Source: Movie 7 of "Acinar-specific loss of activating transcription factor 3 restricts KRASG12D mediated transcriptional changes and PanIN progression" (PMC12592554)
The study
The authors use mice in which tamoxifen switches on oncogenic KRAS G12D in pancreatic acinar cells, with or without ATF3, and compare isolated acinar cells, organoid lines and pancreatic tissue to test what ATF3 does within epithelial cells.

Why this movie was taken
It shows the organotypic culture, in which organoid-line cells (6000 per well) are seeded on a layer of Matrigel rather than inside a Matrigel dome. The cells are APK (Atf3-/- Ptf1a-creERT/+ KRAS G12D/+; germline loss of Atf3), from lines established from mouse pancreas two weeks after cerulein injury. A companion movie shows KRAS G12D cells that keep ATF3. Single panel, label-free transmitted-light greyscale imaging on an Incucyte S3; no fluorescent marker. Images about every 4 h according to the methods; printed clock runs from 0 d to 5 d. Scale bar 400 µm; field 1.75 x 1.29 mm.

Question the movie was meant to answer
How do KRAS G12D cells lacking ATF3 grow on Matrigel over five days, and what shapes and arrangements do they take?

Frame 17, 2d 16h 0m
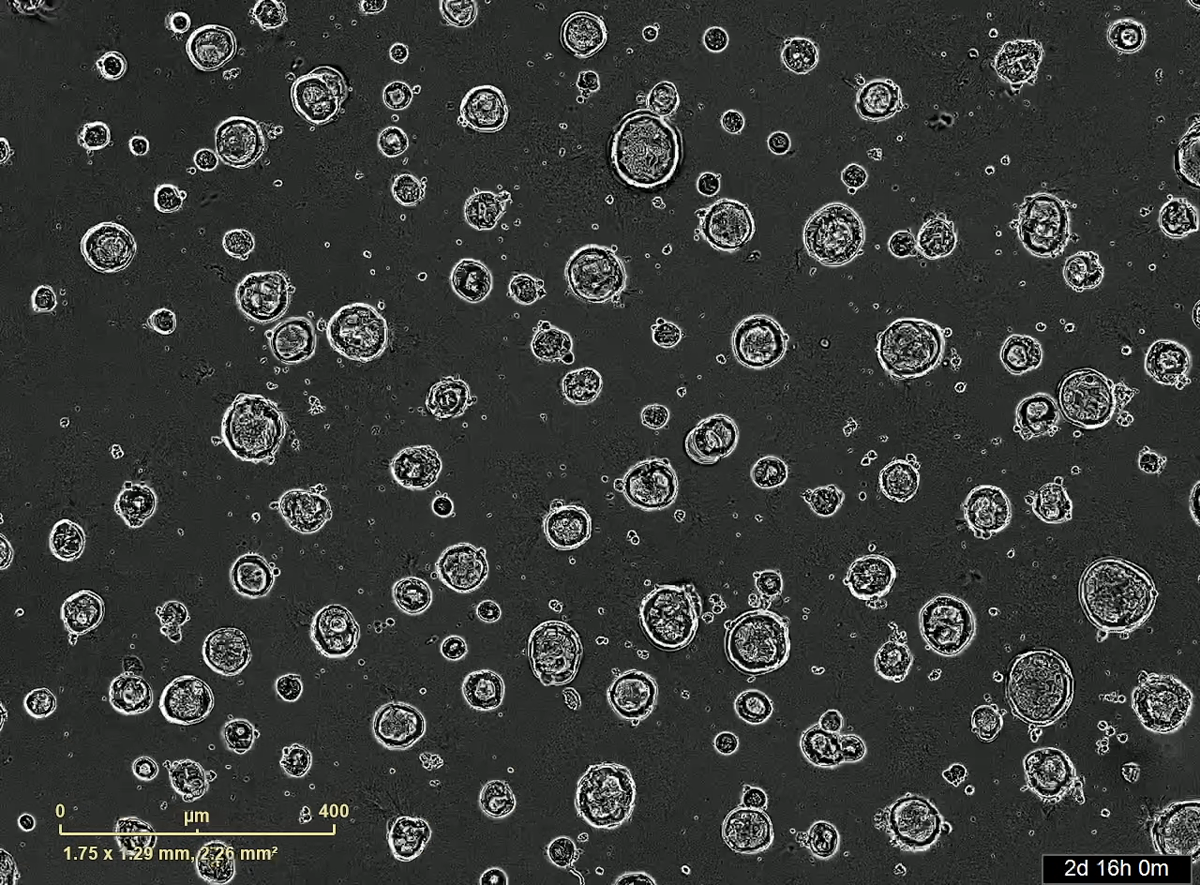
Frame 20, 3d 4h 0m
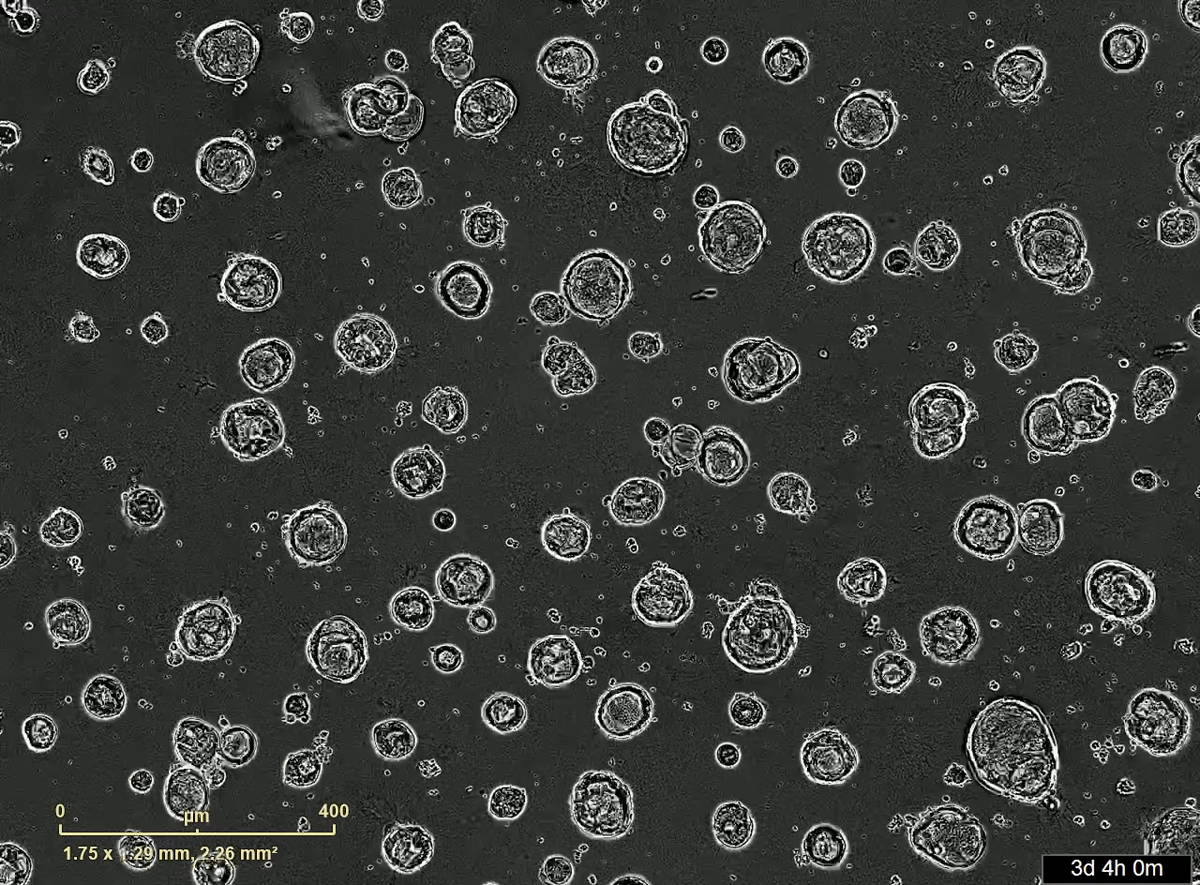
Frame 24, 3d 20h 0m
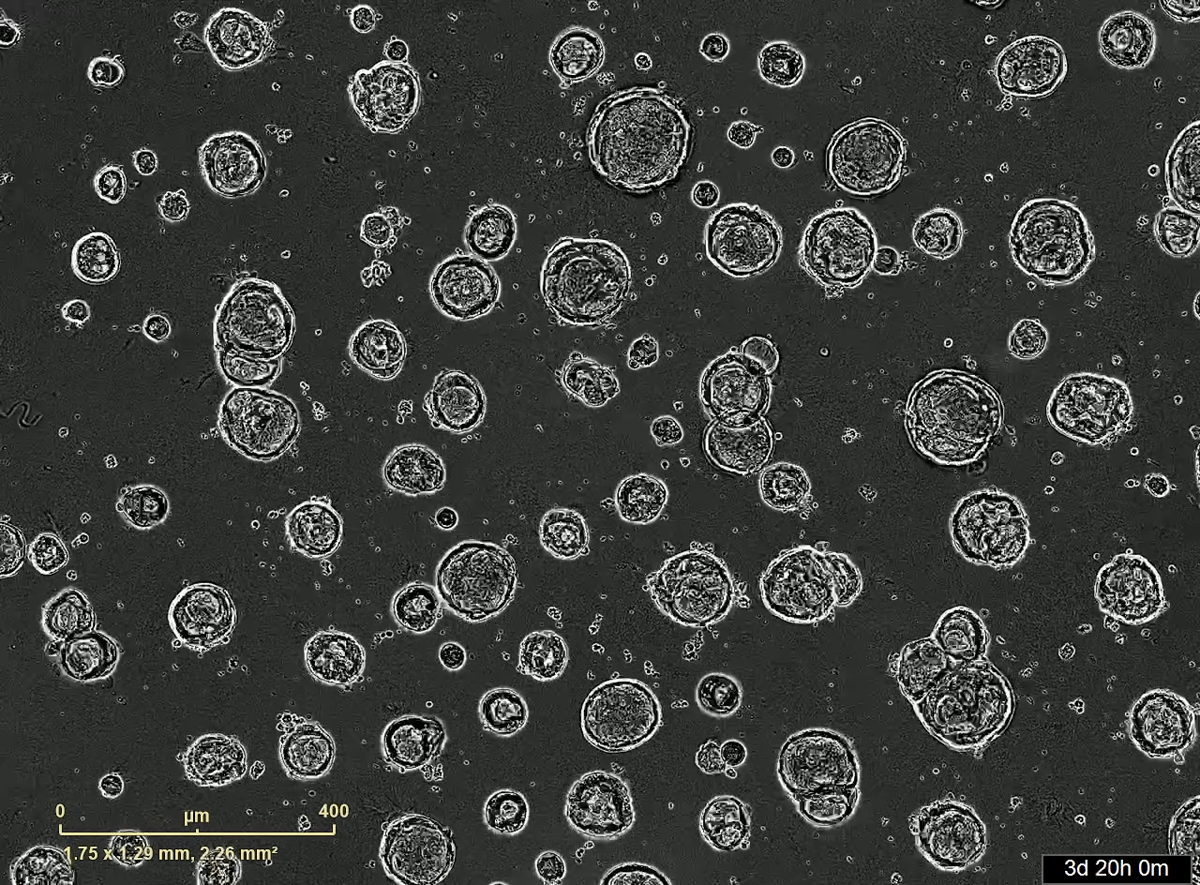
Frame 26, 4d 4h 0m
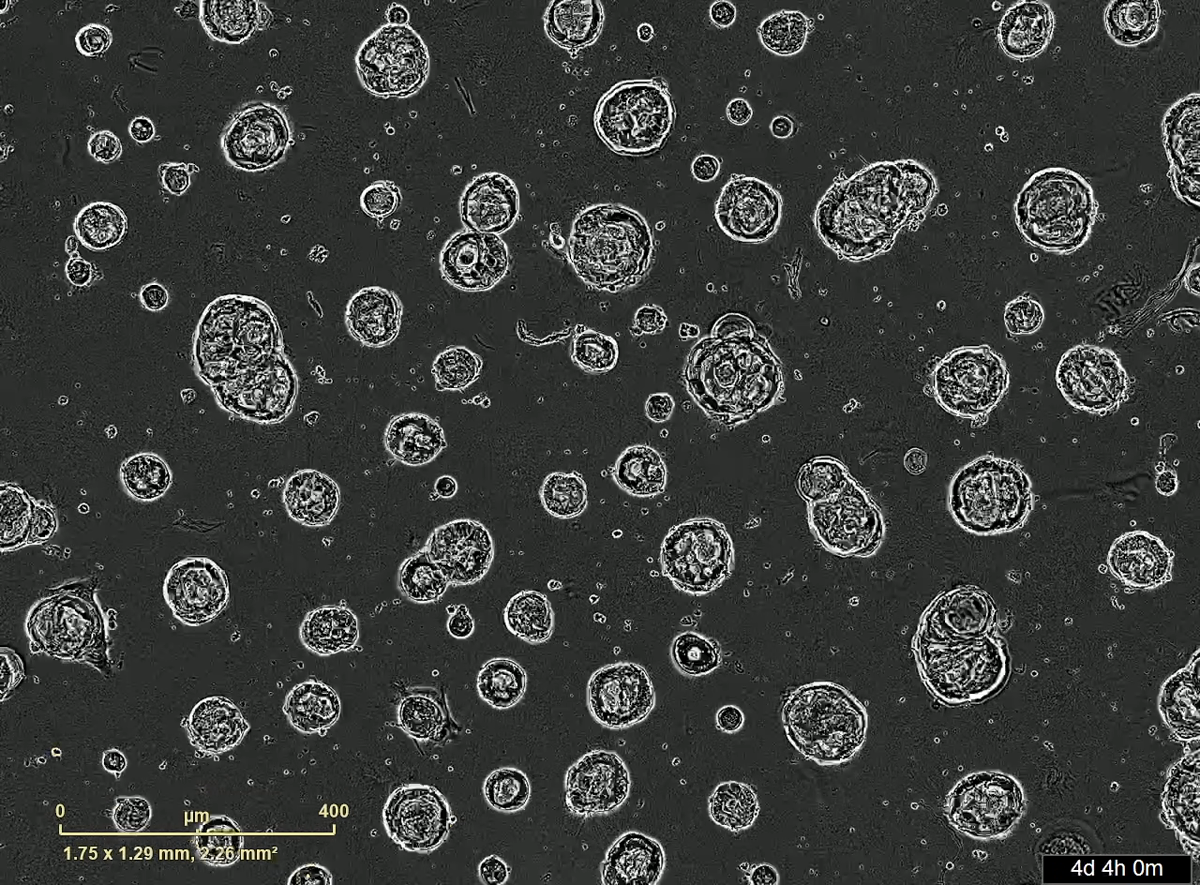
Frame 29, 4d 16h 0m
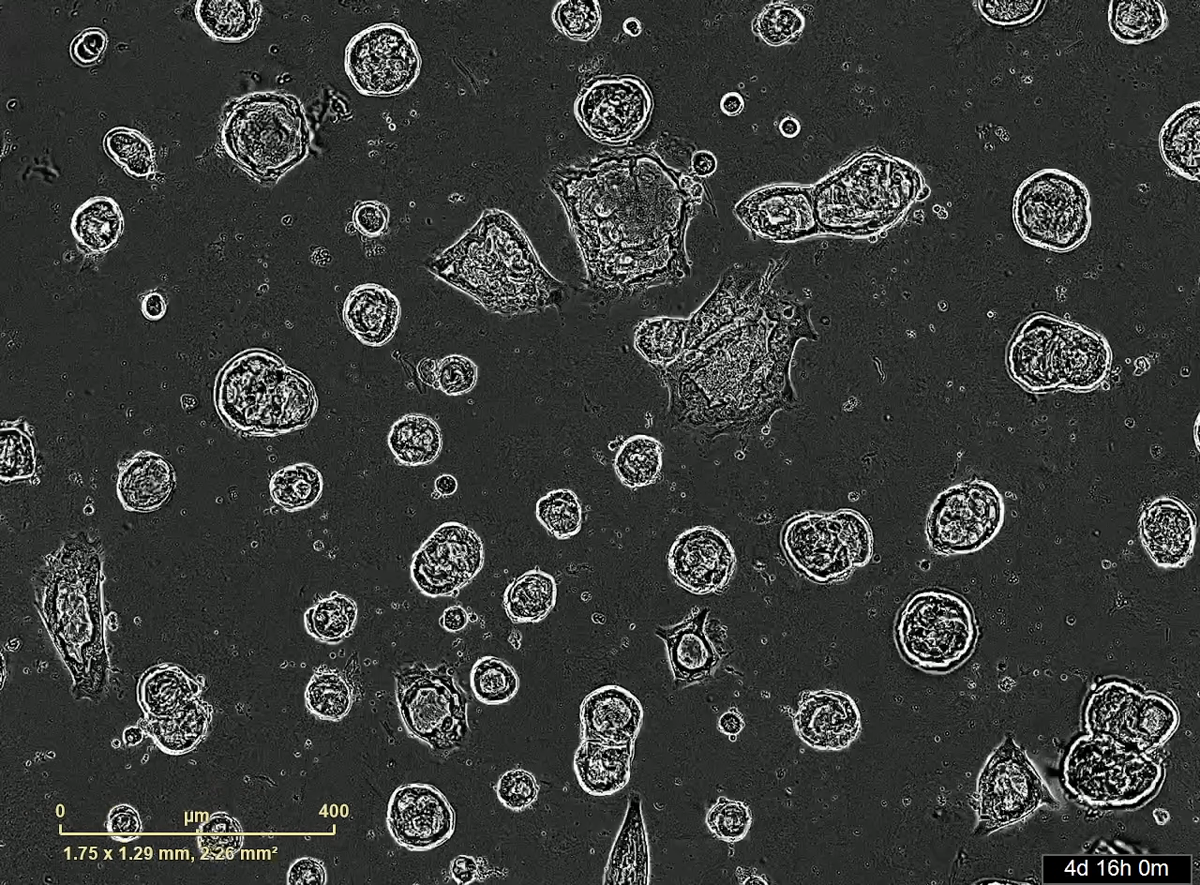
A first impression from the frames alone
One cyst appears to deflate and refill repeatedly, close to the limit of the 4 h sampling. Seen: this sphere is large at 3d 0h, clearly smaller at 3d 4h, large again at 3d 8h, smaller at 3d 12h, and seems to widen at 3d 16h before narrowing at 3d 20h. It keeps its place and has no visible fusion. The notes describe its first collapse but not the repeats. Established: epithelial cysts can pump ions and water into a lumen and lose fluid when junctions leak. Inference: the sphere may be a relaxation oscillator, filling until its wall leaks and then resealing. Refilling within about 4 h is too quick and too reversible for division. The true period could be much shorter and aliased, and a change in height or focus could contribute.

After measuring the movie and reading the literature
Pancreatic cyst repeatedly deflates and refills
One hollow ball of mutant pancreatic cells shrinks to about half its apparent volume and swells back within hours, more than once, which matches a known behaviour of mouse pancreas organoids and is not evidence of a regular clock.

What cannot be tested comes first. There is no lumen dye, no height and no imaging faster than 4 h, so neither the cause nor the true rhythm of this behaviour can be shown in this movie.

What is seen is real. One lone, hollow-looking cyst at the right of the field measures 137, 110, 131, 108, 121 and 110 µm across in six successive images. Treated as an ellipsoid, it loses about half its volume, regains most of it, loses half again, partly recovers and then stays small. Three thresholds agree. The first two drops and the first rebound are two to three times the usual step spread; the last rebound and last drop are not outstanding. At the first collapse 0 of 29 other isolated cysts dropped by more than 10%, which excludes a field-wide focus change. One continuous track excludes different bodies passing through.

How common it is remains weaker. Seven other tracks gave a drop followed by a regain, but shuffled data give 3.7 (p=0.056), and by eye only three of the seven are clean single cysts. Twenty-six of 36 drops did not rebound in this way. The claim therefore rests on one cyst, with three likely companions.

The best reading is loss and regain of lumen fluid. Growth by division is not reversible, both outline axes shrink together, and the paper's histology shows thin-walled hollow cysts in this genotype. A leak that reseals is inferred. A change in height at constant volume is the main rival. A relaxation oscillator is not supported, because the amplitude falls and the 8 h spacing is the shortest cycle these frames can display.

The source paper describes collapse only in domes, where it is one-way and linked to propidium iodide; in the dome crops I viewed, no cyst refilled. Fig. 5 and the supplementary figures contain no on-Matrigel size trace. The KRAS companion movie cannot test a role for ATF3: it offers 32 usable steps of large cysts before they flatten, and small KRAS cysts also gave three automatic refill calls.

The phenomenon is published. Hof and colleagues recorded mouse pancreas organoids that inflate, suddenly collapse and expand again, irregularly and unsynchronised, each event lasting 30 min to 2 h, and modelled this as osmotic filling with wall rupture. Their smaller organoids cycled more, whereas here the largest bodies dropped most, with segmentation caveats. What is left as new is only the setting, and a caution that a shrunken cyst in a still image need not be dead.

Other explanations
Shape or tilt change at constant volume: about 14%. For: height unseen; outline slightly longer when small (119x102 µm, f20). Against: both axes shrink together from 143x131 µm, so height would have to nearly double and return. Untestable without 3D. 
Focus or display artefact: about 4%. For: no isolated cyst within 250 px at f20. Against: three thresholds agree, 0 of 29 other cysts dropped, small debris beside it stays sharp. 
Fusion, shedding or exchange of bodies: about 3% for f19-24. Against: continuous track, solidity 0.98, no partner. It may account for the f13 drop. 
Terminal collapse as in the domes: about 1% for the cycle, since it refills; the final decline (f24-26) could be this or failed repair.

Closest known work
Nearest, opened by passages: PMC7903752, Hof et al. 2021. Mouse pancreas organoids inflate, suddenly collapse and expand again; each oscillation lasts 30 min to 2 h, 2-7 events per organoid over 6 days, unsynchronised, modelled as osmotic filling with wall rupture. Same: species, organ, single-walled cysts, irregular repeated collapse and refill. Differs: normal adult pancreas inside gel, 30 min imaging, more events in smaller organoids (here the largest drop most, with caveats). Left as new: only the setting, KRAS G12D without ATF3 on top of Matrigel, in essentially one well-documented cyst. 
PMC12807866 (opened by passages): making the epithelium leaky collapses pancreatic organoid lumens; supports the leak idea, not spontaneous cycles. 
PMC11269295 (opened by passages): microlumens in PDAC organoids grow then deflate; a different scale. 
PMC8664257 (Hydra inflation-deflation): abstract only. PMC8419000 (intestinal inflation-collapse) and Sebrell 2018 (gastric spheroid rupture): seen only as citations; the former was unavailable.

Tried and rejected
Regular period: rejected, at the sampling limit with falling amplitude. Field-wide focus or scale change: rejected. Threshold dependence: rejected. Identity swap: rejected. Population-wide cycling: not established (7 of 426 triples against 3.7 expected, p=0.056; only 3 of 7 clean by eye). Genotype contrast: untestable (after a crash). First segmentation run gave no output. Debris registration correlated weakly (0.19-0.59) and is not used. The automatic list includes false events, such as an out-of-focus shadow at f7 and fused bodies.

